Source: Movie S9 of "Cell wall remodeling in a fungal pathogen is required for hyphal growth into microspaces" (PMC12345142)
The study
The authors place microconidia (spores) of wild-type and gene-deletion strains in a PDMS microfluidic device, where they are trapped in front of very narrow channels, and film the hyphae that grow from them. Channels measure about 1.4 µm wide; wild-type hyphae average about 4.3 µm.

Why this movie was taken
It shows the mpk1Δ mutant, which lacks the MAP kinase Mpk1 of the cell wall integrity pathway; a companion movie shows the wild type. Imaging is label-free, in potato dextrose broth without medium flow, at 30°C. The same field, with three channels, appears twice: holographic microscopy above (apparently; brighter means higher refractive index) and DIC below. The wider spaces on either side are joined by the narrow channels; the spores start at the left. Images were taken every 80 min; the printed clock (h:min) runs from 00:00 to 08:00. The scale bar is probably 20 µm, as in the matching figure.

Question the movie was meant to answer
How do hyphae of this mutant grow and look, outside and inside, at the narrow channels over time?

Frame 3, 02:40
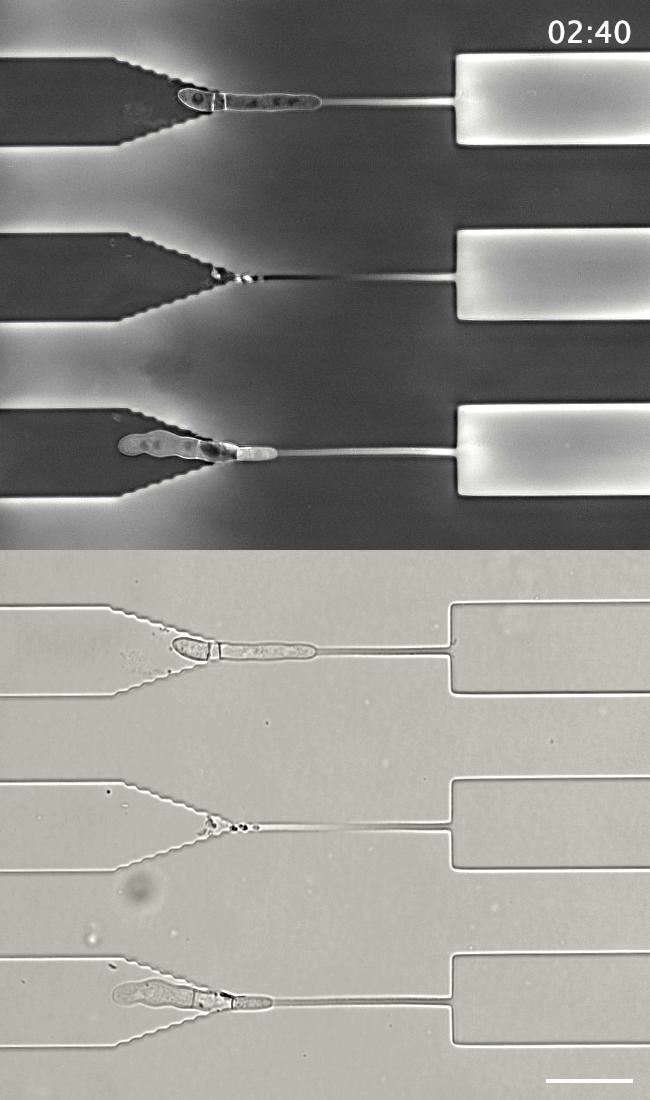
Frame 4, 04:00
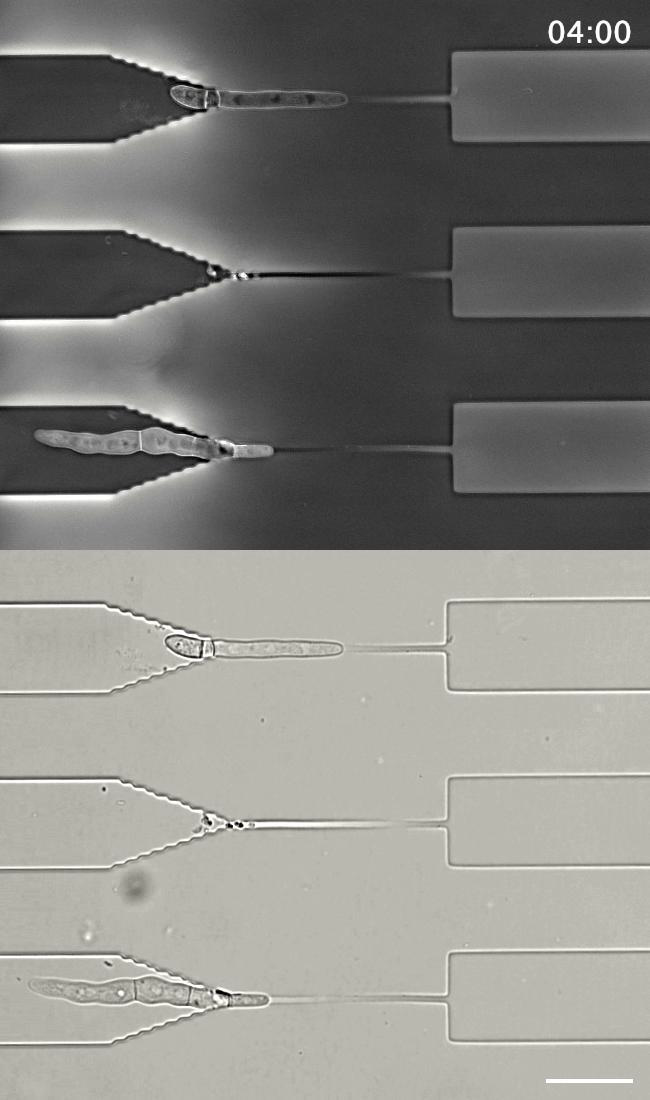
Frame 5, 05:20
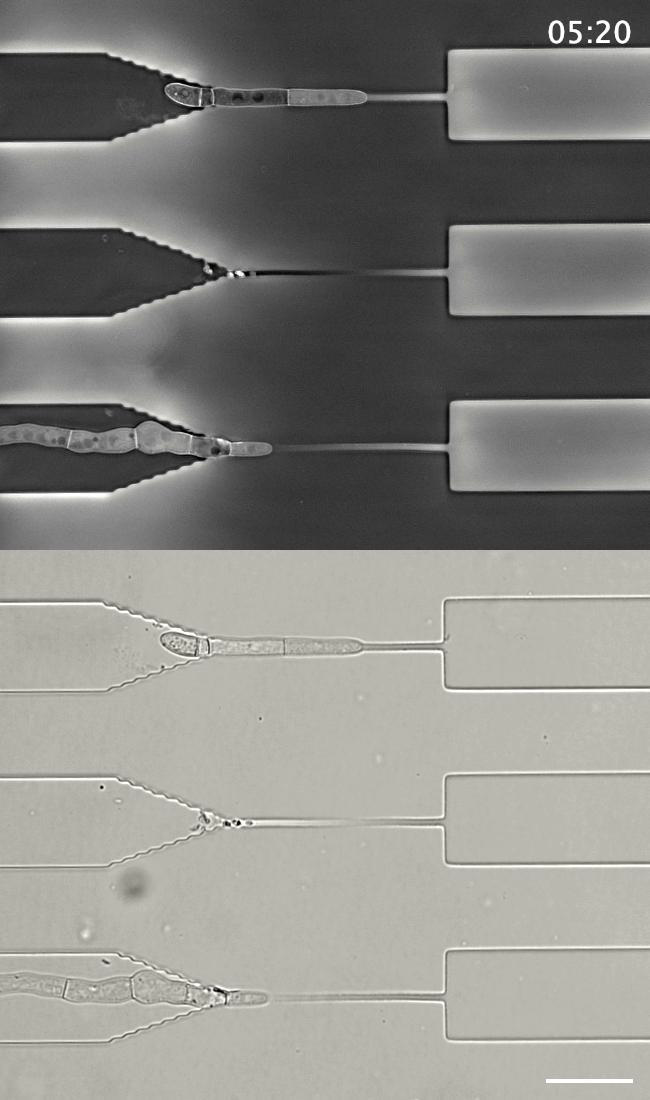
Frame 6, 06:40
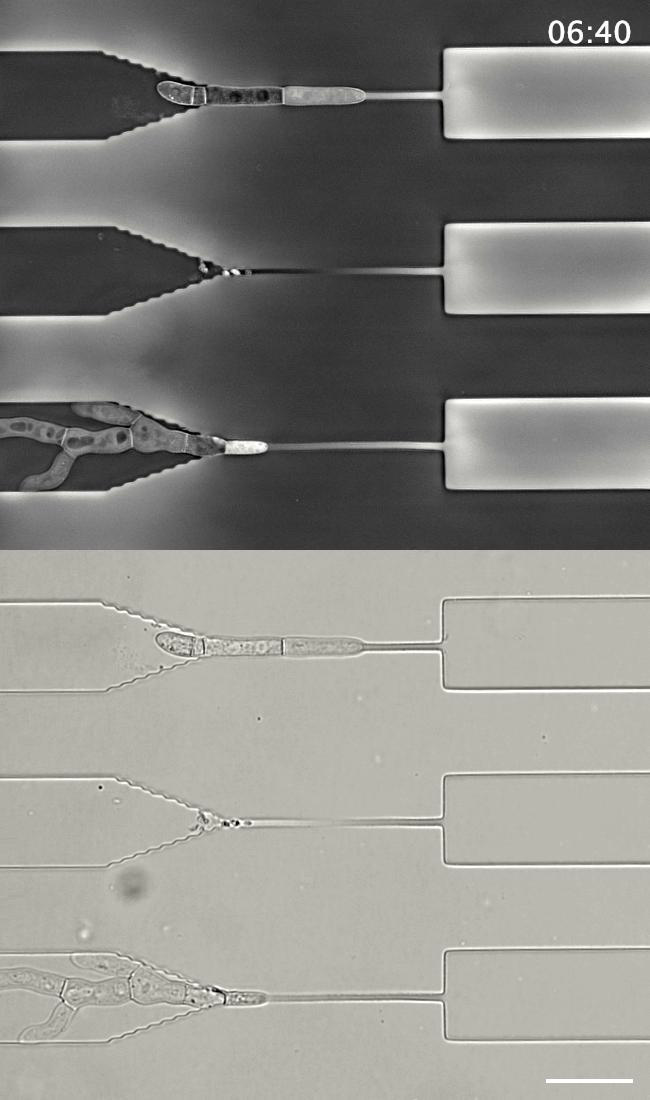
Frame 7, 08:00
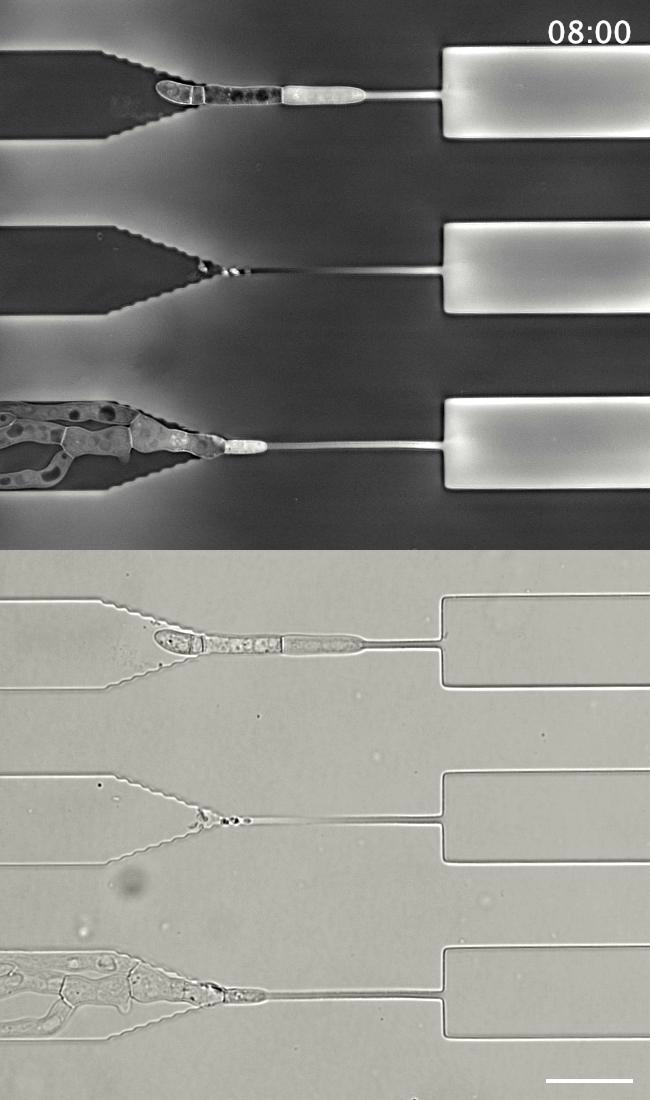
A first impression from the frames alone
The confined apical compartment is walled off, stalls, then brightens step by step without shrinking or bursting. Seen: at 05:20 a new septum sets off an apical compartment about 18 µm long, already brighter in holography and darker in DIC than the compartment behind. By 06:40 the tip has almost stopped, and at 08:00 it has not moved. The apical compartment brightens at each step, while the compartment behind stays darker and vacuolated. Far-chamber brightness changes little between 06:40 and 08:00, so a background shift alone does not explain the last increase. Width is kept and rounder patches appear inside. Known: simple water loss should shrink the tube, and loss of turgor should let the PDMS close on it. Inference: the compartment fails internally behind a septum, by continued import without extension, misplaced wall thickening or cytoplasmic degeneration, rather than by the bursting expected of a weak wall. Only one upper cell is available.

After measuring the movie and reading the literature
Stalled tip cell turns dense beside dense medium
In 2 of 2 mutant hyphae in this movie, a fungal tip cell stuck in a narrow channel is walled off and turns optically dense without visibly shrinking, as the paper reports, but the liquid ahead of these cells also looked denser than in the wild-type movie, so the cause cannot be told from one movie of each strain.

What could not be tested comes first. There is no perfused or humidified holography control, no wild type in matched medium, no viability marker and no calibrated index. The cause of the brightening is therefore open.

The observation itself holds in 2 of 2 mpk1Δ apical compartments. In the upper channel the hypha advances 5-8 µm per 80 min, then 0.5 µm or less after 05:20. At 05:20 a septum sets off a compartment 18-19.5 µm long. Its grey level climbs 122, 154, 194, 219, 222, 254 (the last saturated) while the cell behind stays at 44-59 and PDMS at 55-59. Brightfield changes as well, and width stays near 4 µm within a pixel or two. The lower compartment is also walled off, stalled and bright, but dimmed between 02:40 and 05:20. So 'step by step' holds in 1 of 2.

The paper already reports this. It describes a uniformly high index without organelles at arrested mpk1Δ tips, and Fig. 3B plots these cells and the flat compartment behind.

What I did not find in the passages read is the liquid ahead. Here the far chamber is brighter than PDMS in 10 of 10 frames. In the wild-type movie it is darker until 06:40 and slightly brighter at 08:00. In that one interval 3 of 3 measured wild-type tips stop, and one exit compartment brightens from +25 to +91 over PDMS. In the gas1Δ movie, in true DIC, far-chamber edges reverse sign near 20:40 while the left top edge does not. Concentration by water loss is an inference; the holographic device was not perfused.

Much speaks against medium as the whole cause. The upper hypha grew normally with bright medium ahead at 02:40. The lower cell's brightness follows the medium only weakly (p=0.06 and 0.26). The wild-type exit compartment was already brighter than its neighbour while medium was dark, and the display shifted in its last frame. Wild-type branches in the dense medium did not turn uniformly bright, and a gas1Δ hypha kept advancing. mpk1Δ also passes poorly in the main assay.

I therefore give intrinsic tip failure about 0.4 and medium as a necessary contributor about 0.35. Wall thickening is unlikely, since the interior fills; water loss alone fits poorly with constant size. The first reader's stall, septum and absence of bursting are supported; the mechanism is not. The claim covers two mutant cells in one field. What remains is a modest caution about a published comparison. Figs 1, 2, 4, 5 and S1-S4 were not viewed as images.

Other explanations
A. Intrinsic failure of the mpk1Δ tip, the authors' direction and the first reader's, about 0.4. For: mpk1Δ passage is about 70% reduced in the main assay; the cell behind is spared; brightening starts with septation, not with the first dense medium. Against: one wild-type exit compartment also brightens when its medium changes; no test separates import, condensation and degeneration.
B. Dense outlet medium as a necessary contributor, by solute entry or uptake, about 0.35. Evidence for and against as above.
C. Death and permeabilisation, compatible with A or B and not counted separately. For: organelles disappear, size holds. Against: sharp septum and outline; no dye; at 12:00 the cell exceeds the medium, on a saturated display.
D. Simple water loss as sole cause, about 0.05. Against: constant length, width within 1-2 px; a loss of about 10% in width would be missed.
E. Wall thickening, about 0.03. Against: the whole interior brightens, not a rim.
F. Imaging only (phase, display scaling, halo, focus), about 0.07. For: uncalibrated display, saturation, halos, falling sharpness measures; S4 outlines fade without inverting, so brightfield outlines can change for other reasons, possibly focus. Against: flat PDMS and neighbour, sharp step, brightfield change.
About 0.1 is left for causes not listed.

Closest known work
Nearest opened: PMC12345142, the source paper (passages, Fig. 3, supplement text): same cells, same brightening, already plotted. Left as new: a caution only, that medium ahead differs between the two strains' movies, plus the septum timing, constant size and dimming of the lower cell.
PMC8092280 (opened in passages): hyphae in similar 1 µm channels; depolarized hyphae had twice as many septa in the channels, so septation when tip growth is blocked is known; no refractive-index change in the passages returned.
PMC6011063 (opened in passages): medium in PDMS plates went from 290 to 610 mOsm/kg between Day 4 and Day 7 and it cites work on evaporation in PDMS devices; same proposed process for medium, no fungus, a smaller and slower rise than PDMS-matching would need (inference).
Abstract only: PMC8262946 (tips fragile and rupturing in channels), PMC9599855 (water pervaporation through PDMS), PMC5519613 (Woronin bodies plug septa).

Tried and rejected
Automatic septum and tip finding failed in frames 1-4, and scale detection first caught the image border, so a check µm values are wrong; redone with the 87-px bar. Global gain change rejected for the upper cell: PDMS and neighbour flat. Air-filled far chamber unlikely: the channel grades smoothly through PDMS contrast. A link of brightness to medium in the lower cell was tried and is not significant (rho 0.65, p=0.06; 0.42, p=0.26). S4 (mpk1Δ): far outline fades and returns, never inverts, and no compartment brightening could be read. The wild-type exit value at 04:00 (sd 60) mixes cell and channel and is not used; the upper-branch position at 05:20 is threshold-limited and not used. Wild-type 'HT far' values in a check include hyphae and are not used. In my first version I gave medium 0.5 as necessary contributor; lowered to 0.35 after listing the contrary measurements.

